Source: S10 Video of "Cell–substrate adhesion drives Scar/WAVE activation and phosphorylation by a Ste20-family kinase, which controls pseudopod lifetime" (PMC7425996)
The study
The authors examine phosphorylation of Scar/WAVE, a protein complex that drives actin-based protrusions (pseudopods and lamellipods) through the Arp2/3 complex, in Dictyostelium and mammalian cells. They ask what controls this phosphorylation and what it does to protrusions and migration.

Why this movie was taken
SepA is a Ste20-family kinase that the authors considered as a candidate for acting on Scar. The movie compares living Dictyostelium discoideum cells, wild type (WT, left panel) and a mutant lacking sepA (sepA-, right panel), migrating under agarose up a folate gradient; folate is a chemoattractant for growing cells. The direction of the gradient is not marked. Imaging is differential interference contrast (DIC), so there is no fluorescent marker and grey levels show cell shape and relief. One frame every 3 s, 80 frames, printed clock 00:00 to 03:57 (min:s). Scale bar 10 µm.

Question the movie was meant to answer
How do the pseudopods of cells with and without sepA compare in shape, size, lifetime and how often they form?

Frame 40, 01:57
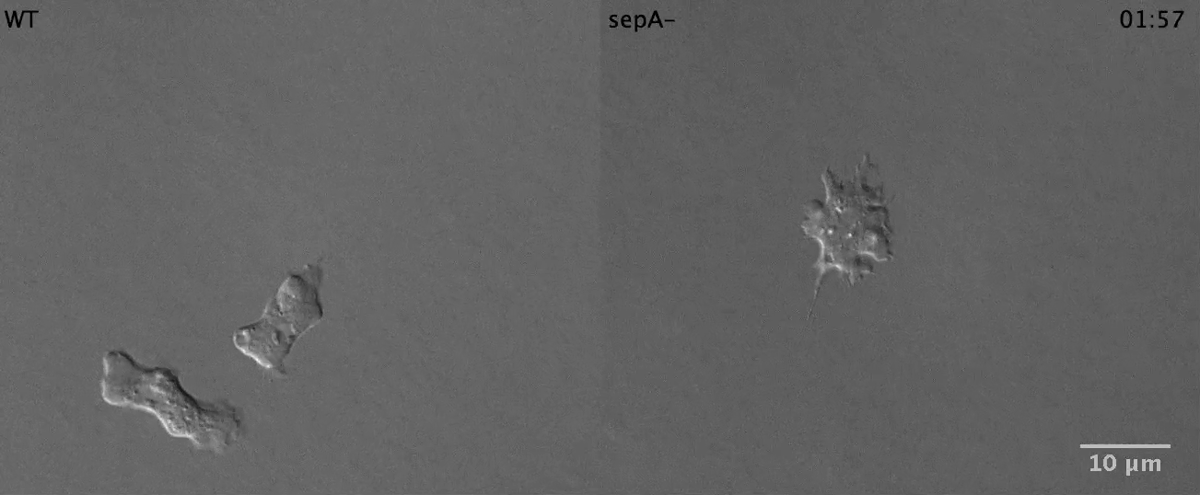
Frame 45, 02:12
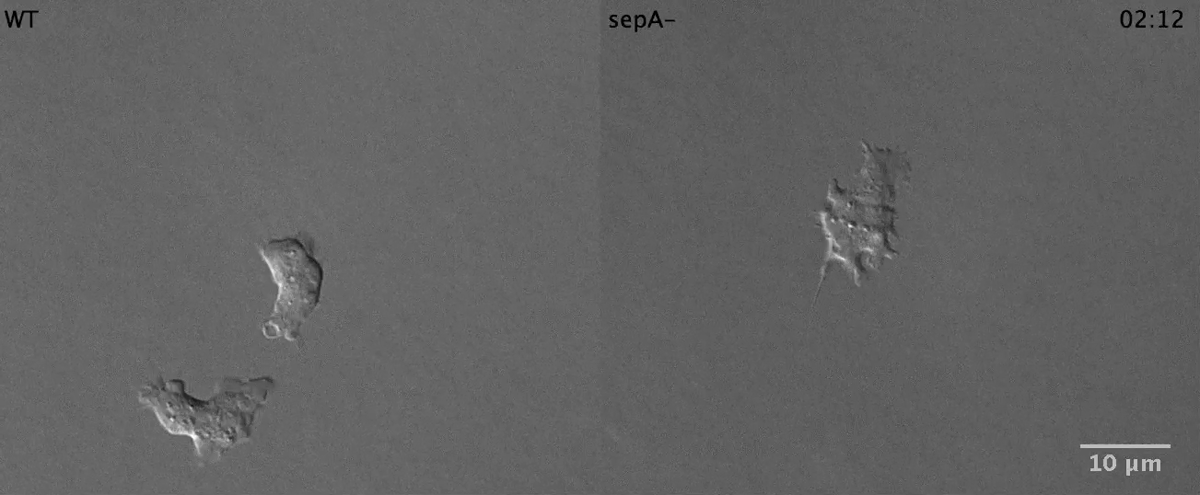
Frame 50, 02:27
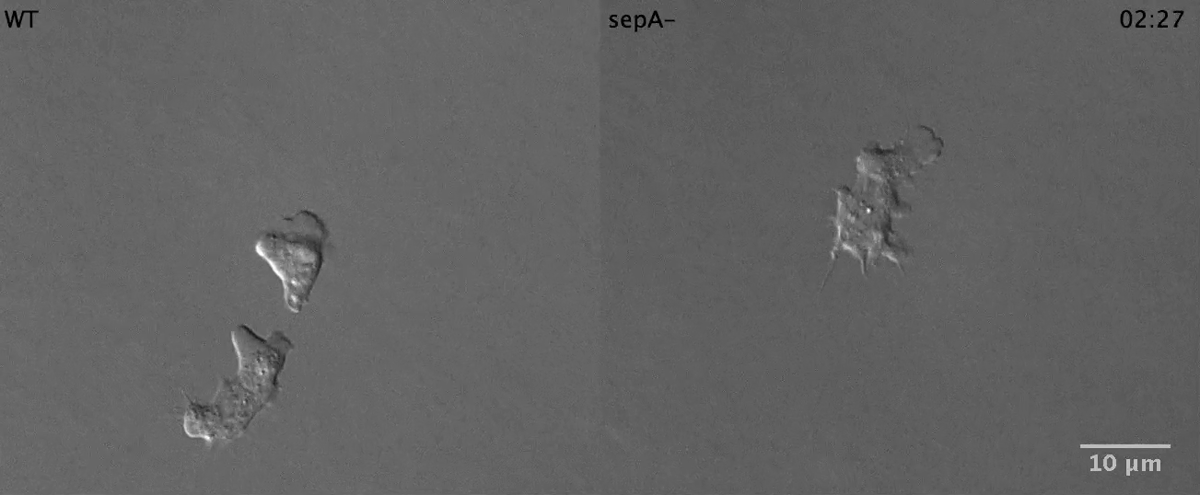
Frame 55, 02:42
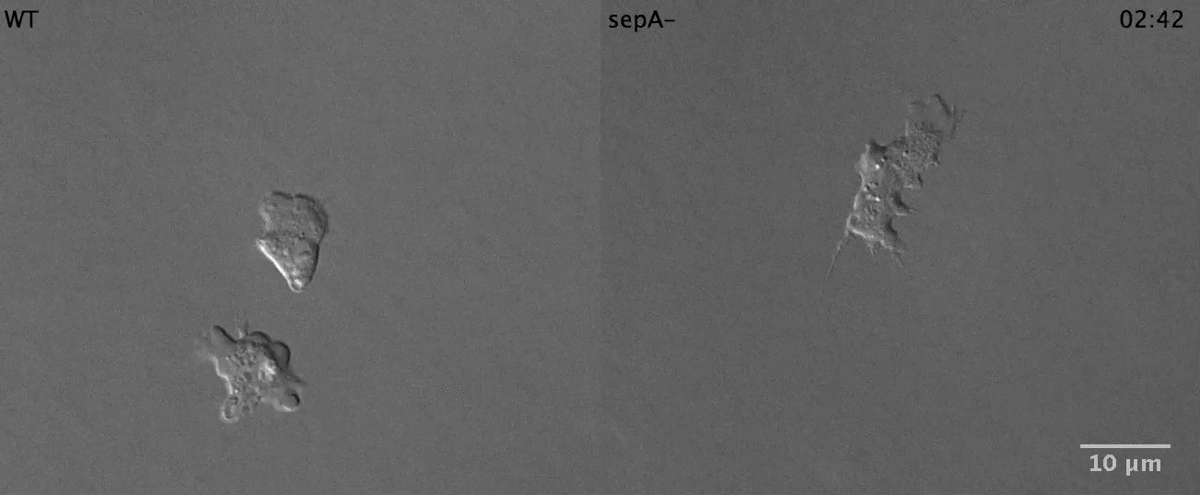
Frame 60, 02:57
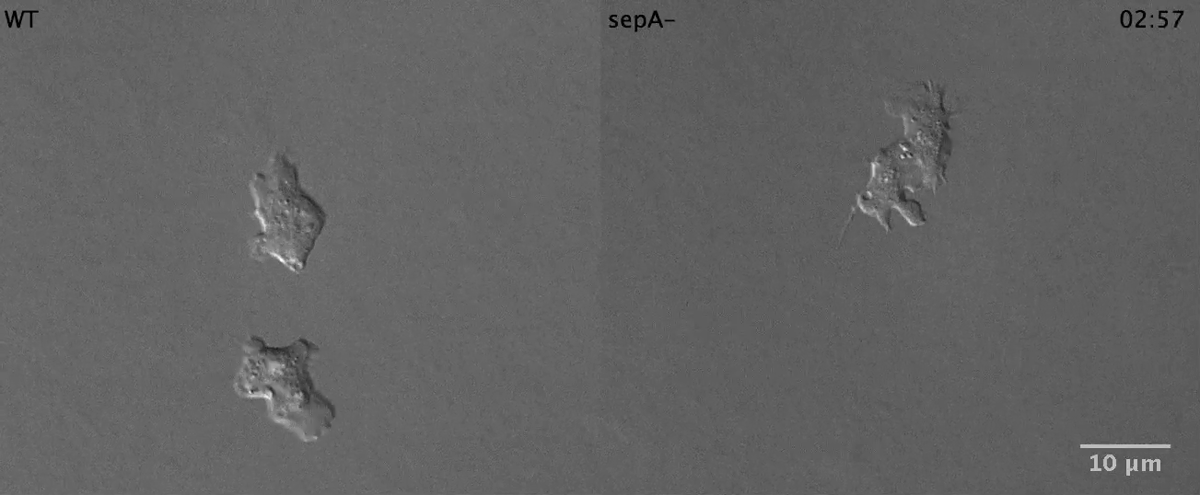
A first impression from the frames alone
The neighbour repolarises right after its finger reaches the other cell's tail, possibly contact inhibition. Seen: by 02:21 the neighbour's finger comes to within about 1 µm of the other cell's rear, or touches it. It advances no further. By 02:27 it has shrunk where it stood, and a second lobe has started to its side. That lobe tapers to a spike by 02:33 and withdraws. The neighbour then covers itself with rounded knobs by 02:42 and leaves in the opposite direction for the rest of the movie. Over 02:24-02:27 the front cell throws out a new sheet at the pole farthest from the contact. The notes describe the stall and the front change separately and do not link them to the encounter. Established: contact-dependent repulsion exists in several migrating cell types, and Scar/Rac at a front can be shut down locally. Inference: contact may have ended the front and reset polarity in one or both cells. This would also make wild-type front lifetimes in this movie partly a neighbour effect, while the sepA- cell met no neighbour. These fronts also stall without any contact, so coincidence is a serious alternative.

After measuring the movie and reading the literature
Near-miss between two amoebae, repulsion not shown
In one pair of wild-type amoebae, a finger stops about a micrometre short of the other cell and its owner later turns aside, but no contact is resolved and the finger lasts a normal time, so repulsion is neither shown nor excluded.

When a crawling amoeba meets another, does it stop and turn because of the meeting? That cannot be tested here: there is one pair, no contact marker and no matched set of fronts without neighbours. What can be checked does not support the stronger parts of the idea.

The sequence is real. A rounded finger on the neighbour grows toward the tail of the vacuole-bearing cell, and the gap falls from 4.2 to about 1 µm between frames 45 and 48. The finger stops and fades by about frame 52, a second lobe becomes a spike and withdraws, and knobs appear. Enlarged pixels still show a background strip of about 0.5 µm at closest approach. Touch between frames, or through an unseen fibre, remains possible.

Several details weaken a causal link. The finger holds its place while the gap reopens, mainly because the other cell's tail keeps retracting, as it did before. The neighbour's net growth stays directed at that cell for about 15 s, and is clearly reversed only about 30 s later, at a gap near 6 µm. The turn is 90-100 degrees, not a reversal. The front cell throws a new sheet at frame 50, but was already travelling that way and keeps its heading. The one finger concerned was not short-lived: about 18 s, against 12.8 ± 4.3 s for the paper's wild-type pseudopods, which form four to five times a minute.

Other counts go the other way. In 2 of 2 approach episodes the neighbour turned by 90 degrees or more during or soon after, and every such turn in this panel, by either cell, fell at gaps of 1.5-5.6 µm. The cells spent most of the scored time that close. Of three solitary cells, only the S11 wild type turned that far, and a speck at its field edge leaves an unseen neighbour possible; the rescued cells in S4 and S9 did not.

My best explanation, at about 60%, is ordinary pseudopod turnover beside another cell. Contact repulsion, or a diffusible cue such as depleted folate or secreted AprA, remain rivals. No other opened movie showed a comparable encounter in the sampled frames.

I found no mention of it in the paper; a referee raised contact inhibition only for a removed confluence experiment. Collisions with or without following are already described in Dictyostelium. This event gives no evidence that neighbours shortened wild-type front lifetimes.

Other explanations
1. Contact or near-contact repulsion that resets c2 (about 15%, inference). For: the stall coincides with closest approach; 2 of 2 approach episodes accompany a turn of 90 degrees or more. Against: no resolved contact, 1 of 1 finger of normal lifetime, growth toward c1 for 15 s more, about 30 s before clear reversal of growth, a sideways turn rather than a reversal.

2. Diffusible cue: a local folate shadow of the other cell, or a secreted repellent such as AprA (about 18%, inference). For: Dictyostelium under agarose steer on self-made folate gradients; AprA repels growing cells; needs no touch and allows delay. Against: c2 approached c1 twice; net c2 growth is toward c1 below 2 µm (+3.9 µm² per frame, 6 frames) and away beyond 9 µm (-1.8, 17 frames), confounded by time; no reporter; gradient direction not marked.

3. Mechanical obstruction by c1's tail or agarose (about 5%). Against: a strip remains and the tail is moving away.

4. Imaging artefact (under 2%). Against: no drift or splice in these frames.

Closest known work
Nearest, PMC7213982 (opened): contact following locomotion in Dictyostelium; after collision two cells either form a tail-following pair or do not. Same: front-to-tail encounter. Differs: a mutant lacking chemotactic activity, not folate-guided vegetative wild type. Left as new: nothing established; only the untested possibility of avoidance under folate.

PMC5095226 (opened): models of Dictyostelium under agarose with folate; a self-generated gradient with receptor saturation fits best, and adding interaction or overcrowding did not improve the fit. Population level, not single encounters.

PMC7465517 (opened): pseudopods have ordered place, timing and lifetimes. Fits spontaneous turnover; no encounters in the passages read.

PMC5821085 (opened): AprA repels growing Dictyostelium; diffusible, not contact.

PMC4761371 (not opened; abstract): contact inhibition of locomotion in fibroblasts, neural crest and haemocytes.

PMC6414676 (not opened; abstract): front wounding reverses Dictyostelium; similar sequence, different cause.

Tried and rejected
Gap with two mask thresholds: one merges the cells at frame 48, so the sub-micrometre gap is method dependent. Gain-run lifetimes: loose linking and different masks between movies, used only as support. Directed gain by gap class: confounded by time, one pair. Turn-angle comparison with S4, S9 and S11: one cell each, different strains or markers, overlapping windows, so no p value is claimed; 2 of 3 came out against my reading. A local-variance mask was rejected because it merged cells too early. The thin line from c1's tail in frame 51 hints at a fibre but is not seen reaching the finger. The S4 ScarS8A trailing body seems to begin as the cell's own downward arm that thins and separates; not usable as an encounter and not pursued.

